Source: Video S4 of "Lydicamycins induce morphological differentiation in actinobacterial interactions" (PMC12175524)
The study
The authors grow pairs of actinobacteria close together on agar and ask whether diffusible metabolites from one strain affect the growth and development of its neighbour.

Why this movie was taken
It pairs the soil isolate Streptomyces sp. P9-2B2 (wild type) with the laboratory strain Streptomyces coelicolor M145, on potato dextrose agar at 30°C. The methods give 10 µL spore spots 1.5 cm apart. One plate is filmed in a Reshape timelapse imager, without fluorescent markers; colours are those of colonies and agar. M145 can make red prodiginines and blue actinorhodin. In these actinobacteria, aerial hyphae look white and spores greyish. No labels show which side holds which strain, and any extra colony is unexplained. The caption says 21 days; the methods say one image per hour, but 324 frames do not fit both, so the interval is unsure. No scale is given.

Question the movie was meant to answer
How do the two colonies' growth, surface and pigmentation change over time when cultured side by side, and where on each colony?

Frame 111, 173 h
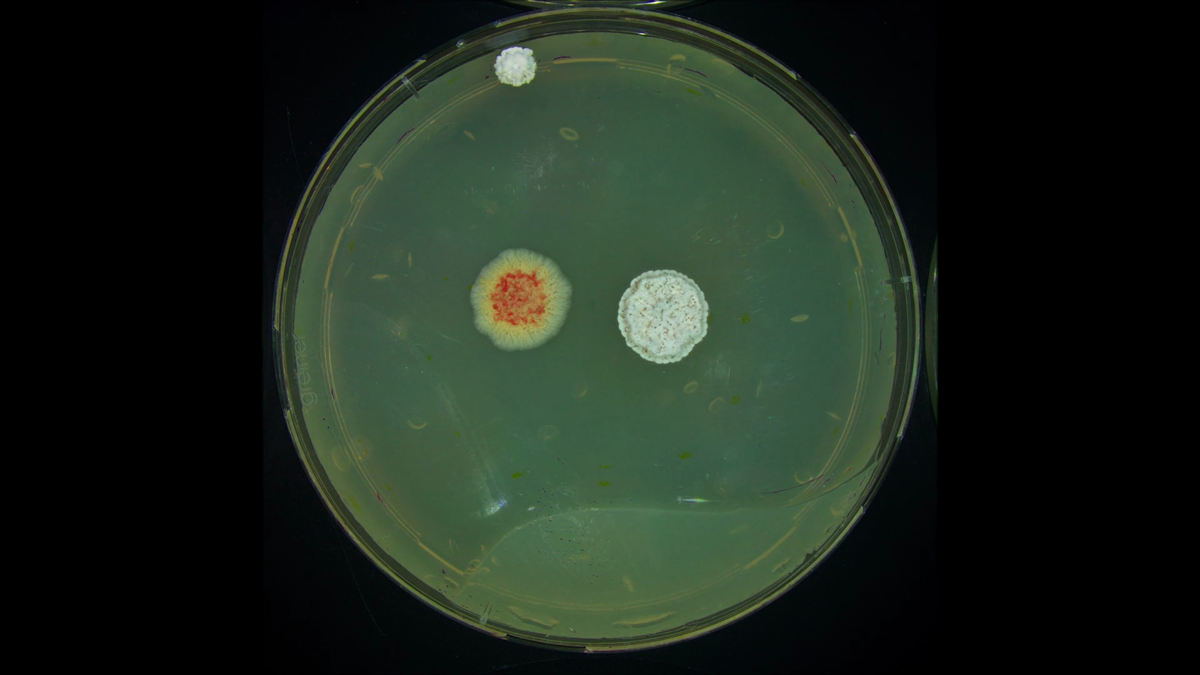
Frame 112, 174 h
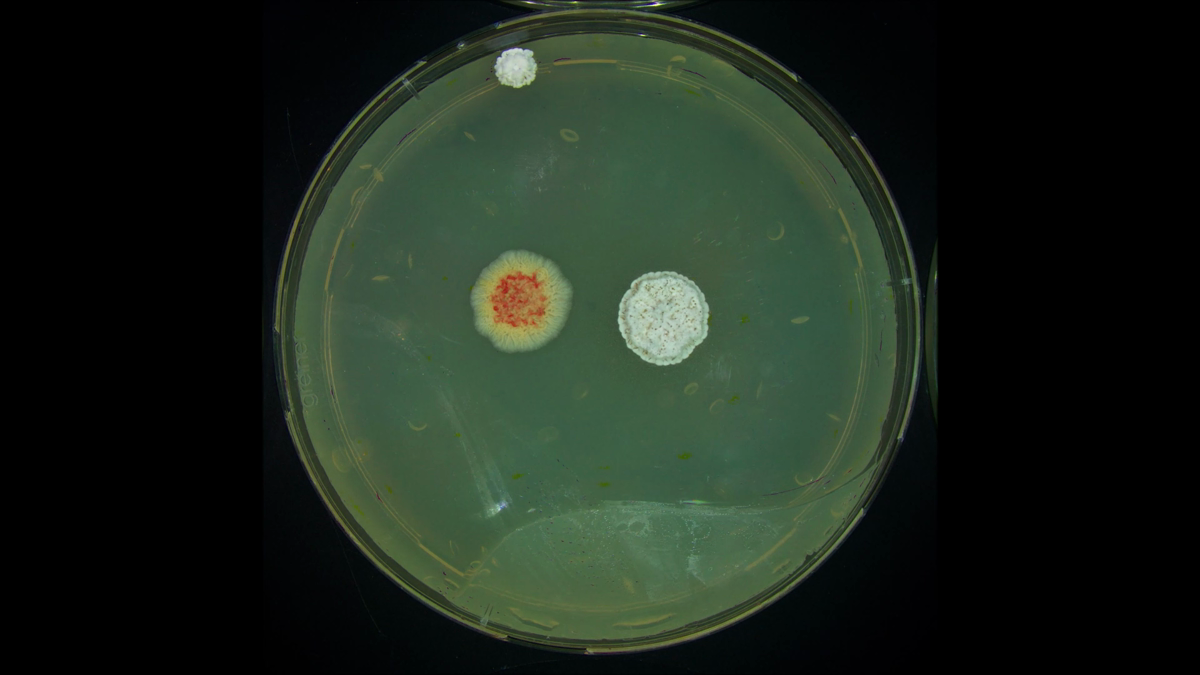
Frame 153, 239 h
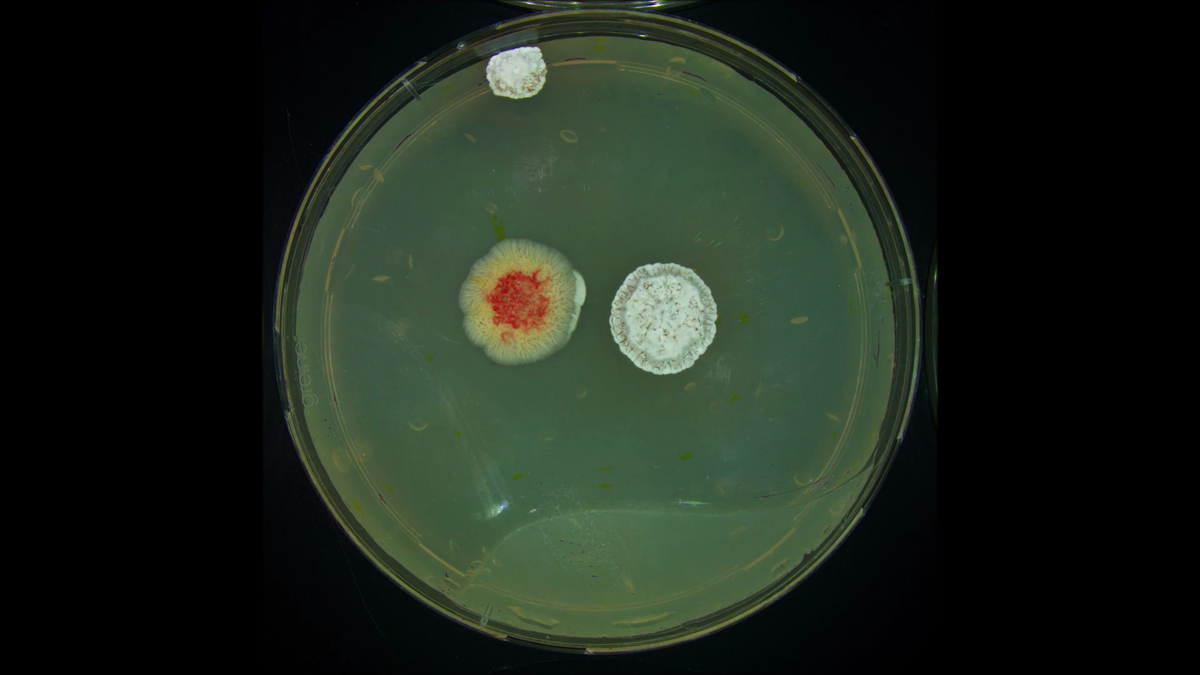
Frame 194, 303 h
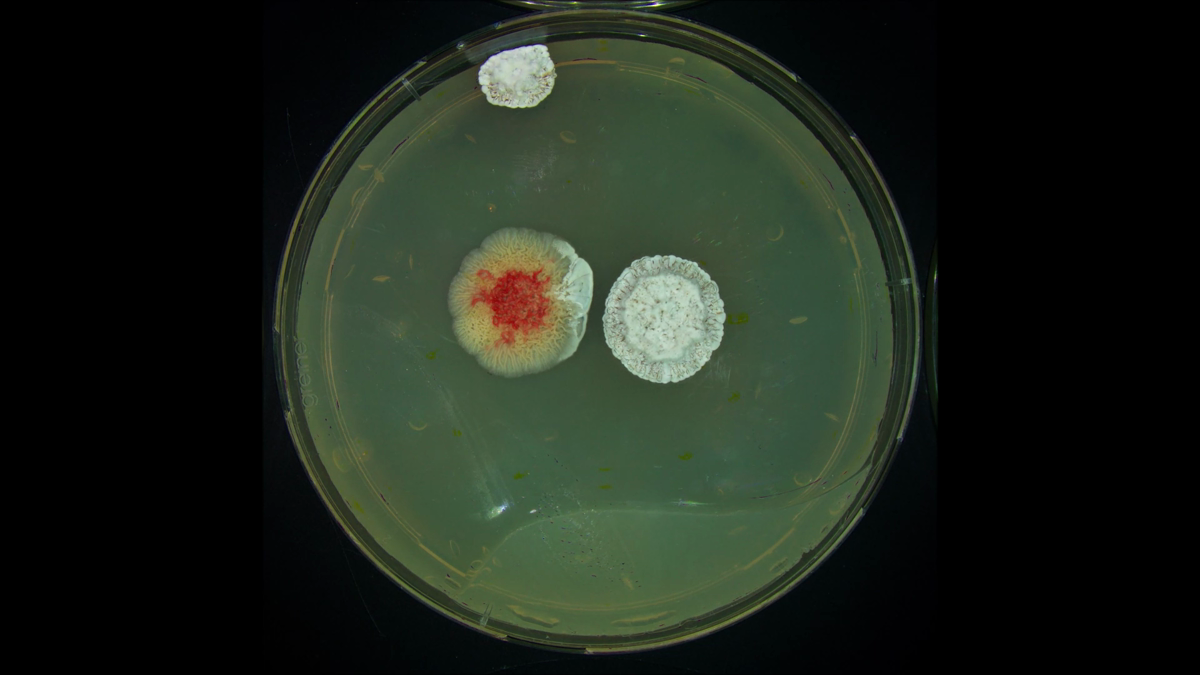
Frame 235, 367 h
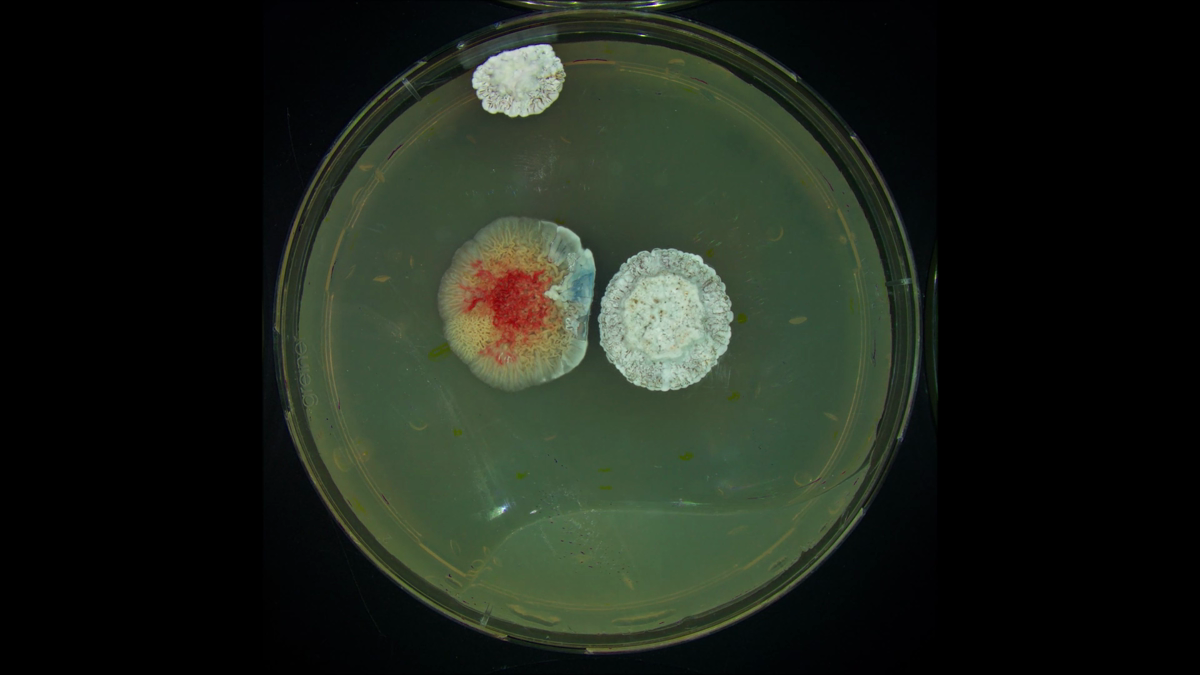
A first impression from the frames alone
The facing edge is first stimulated, then arrested. Seen: a pale crescent appears at about 207 h only on the facing side. It bulges ahead of the rest of the margin to about 243-259 h, slows after about 270 h and nearly stops by about 320-367 h, while the far margin keeps advancing. Established: neighbours' metabolites can induce aerial growth in streptomycetes. Inference: M145 may respond in a dose-dependent way to one diffusing agent, stimulated at low dose and restrained at high dose. Alternatively, an early developmental signal is followed by nutrient exhaustion in the narrowing gap. Simple inhibition or simple starvation would not readily predict the early extra growth.

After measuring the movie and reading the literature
Colony edge nearest neighbour advances, then stops
In two of two films, each showing one Streptomyces coelicolor colony beside another soil Streptomyces, part of the edge facing the neighbour first got ahead of the far edge and then almost stopped while the far edge kept growing; the cause was not tested.

What is missing comes first. No movie shows S. coelicolor alone, beside itself, or beside a lydicamycin-deficient neighbour, so the cause cannot be tested here. There is one plate per strain.

The observation itself holds in 2 of 2 S. coelicolor colonies. In the main movie the left colony turns red and later blue, so it is almost certainly M145. At frame 133 a pale crescent appears on its side facing the white P9-2B2 colony, and a local bulge is visible there at frame 120. At 258 h the upper facing sector stood 6.8 px ahead of the median non-facing margin; at 367 h it was 5 px behind. Its speed fell from about 5 to 0.3-0.6 px/day while the far side held near 4. In M1146, which lacks prodiginines, the facing side led the far side by 5 px at frame 85 and then almost stopped while the far and side margins continued at about 0.21 px/frame.

The 'stimulated' half is weaker than the 'arrested' half. In M145 the sector was already faster at 85 h, the exact facing direction hardly accelerates, and a lobe elsewhere is as large. Aligned to local whitening, speed rises from 4.5 to 5.7 px/day over 17 upper angles and from 4.4 to 4.9 over 18 lower ones, but 16 angles beyond 70 deg show no rise. In M1146 the facing side is not faster than other margins become later; it starts sooner. An earlier start may describe the first phase better than faster growth.

The arrest has no single simple rule. Half-speed was reached in 10 of 15 facing angles, with 12.7-28.7 px of gap left and 61-141 h after whitening. The central angles agree on 16-22 px, which suits gap limitation. Yet the sender advanced 8 px into that gap while M145 was nearly stopped, so complete exhaustion is not the whole story.

I infer a developmental signal reaching the near side first, followed by slowing from the closing gap, an inhibitor, or maturation. The single-agent, two-dose idea is allowed but untested. Other receivers do not extend the claim: P9-2B1 could not be tracked, P9-2B3 was not measured, and P9-2B1 with the lyd mutant showed no facing lead under crude tracking.

The source paper reports induced sporulation and that lydicamycin inhibits P9-2B1 early but induces later; I found no front kinetics there, but the Fig S10 picture was not opened. Promotion and inhibition between Streptomyces are known. This is a repeated detail of a known kind of interaction.

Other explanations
1. One agent, stimulating at low dose and restraining at high dose (the reader's idea), about 25%, overlapping with the best reading. For: the order is right; pure lydicamycin inhibits P9-2B1 when present from the start but induces sporulation later; the sender still advanced 8 px while M145 was nearly stopped, which favours an inhibitor or terminal differentiation over complete starvation. Against: no dose measured; the first phase in M1146 looks like an earlier start.
2. Nutrient or space limitation as cause or part-cause of the arrest, about 50%. For: central angles (-24..+16) reached half-speed with 16-22 px left; the sender's facing edge also slowed. Against: over all 10 arrested angles the gap ranged 12.7-28.7 px; M1146 slowed with about 25 px, or 3.5 mm at its own scale; it does not explain the early lead.
3. Arrest at a fixed delay after differentiation, under 15%: the delay ranged 61-141 h and some outer angles were not halved by the end of the window.
4. Chance lobe or faster-growing sector, about 20% for the M145 lead alone. For: equal lobe elsewhere, one-flanked pulse, sector already faster at 85 h, later pale fan-shaped sectors. Against: M1146 shows a broad facing lead.
5. Edge-detection artefact of a brighter rim, under 10%: visible step in the outline, lead before whitening, thresholds agree.

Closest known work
Nearest opened: PMC12175524 (source): same movie; neighbour-induced aerial growth and sporulation wave, lydicamycin inhibitory early and inducing later. Left as new: front kinetics, the early facing lead followed by near-stop, in two S. coelicolor colonies.
PMC3201933 (opened, passages): secreted compounds of one Streptomyces promote or inhibit growth and aerial mycelium of another. Differs: appearance time on conditioned agar; passages read describe no edge-resolved lead then arrest.
PMC7760128 (opened, passages): prodiginines delay aerial growth in M145; fits its late whitening. No neighbour, no front speed.
PMC5215285 (abstract only): Streptomyces exploration triggered by other microbes; a different, fast growth mode.
PMC12919038 (abstract only): B. subtilis sporulation wave with expansion kept up by a narrow non-sporulating front; no neighbour.

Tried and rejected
First tracking used a centre 2-3 px off and made the facing side look short early; replaced. A low paleness threshold put every angle's whitening at frame 61; 48 used instead. Angles -172/-176 whiten falsely at 180 h and -112/-116 are doubtful. S1 tracking followed halos, not used. The speed peak at 171-176 h is the plate shift; speeds after about 425 h are distorted by agar darkening and the crack. A pulse travelling round the whole margin was considered and dropped: it fails beyond 70 deg. Arrest at a fixed delay after whitening was dropped: the delay ranges 61-141 h. A dose threshold could not be tested.

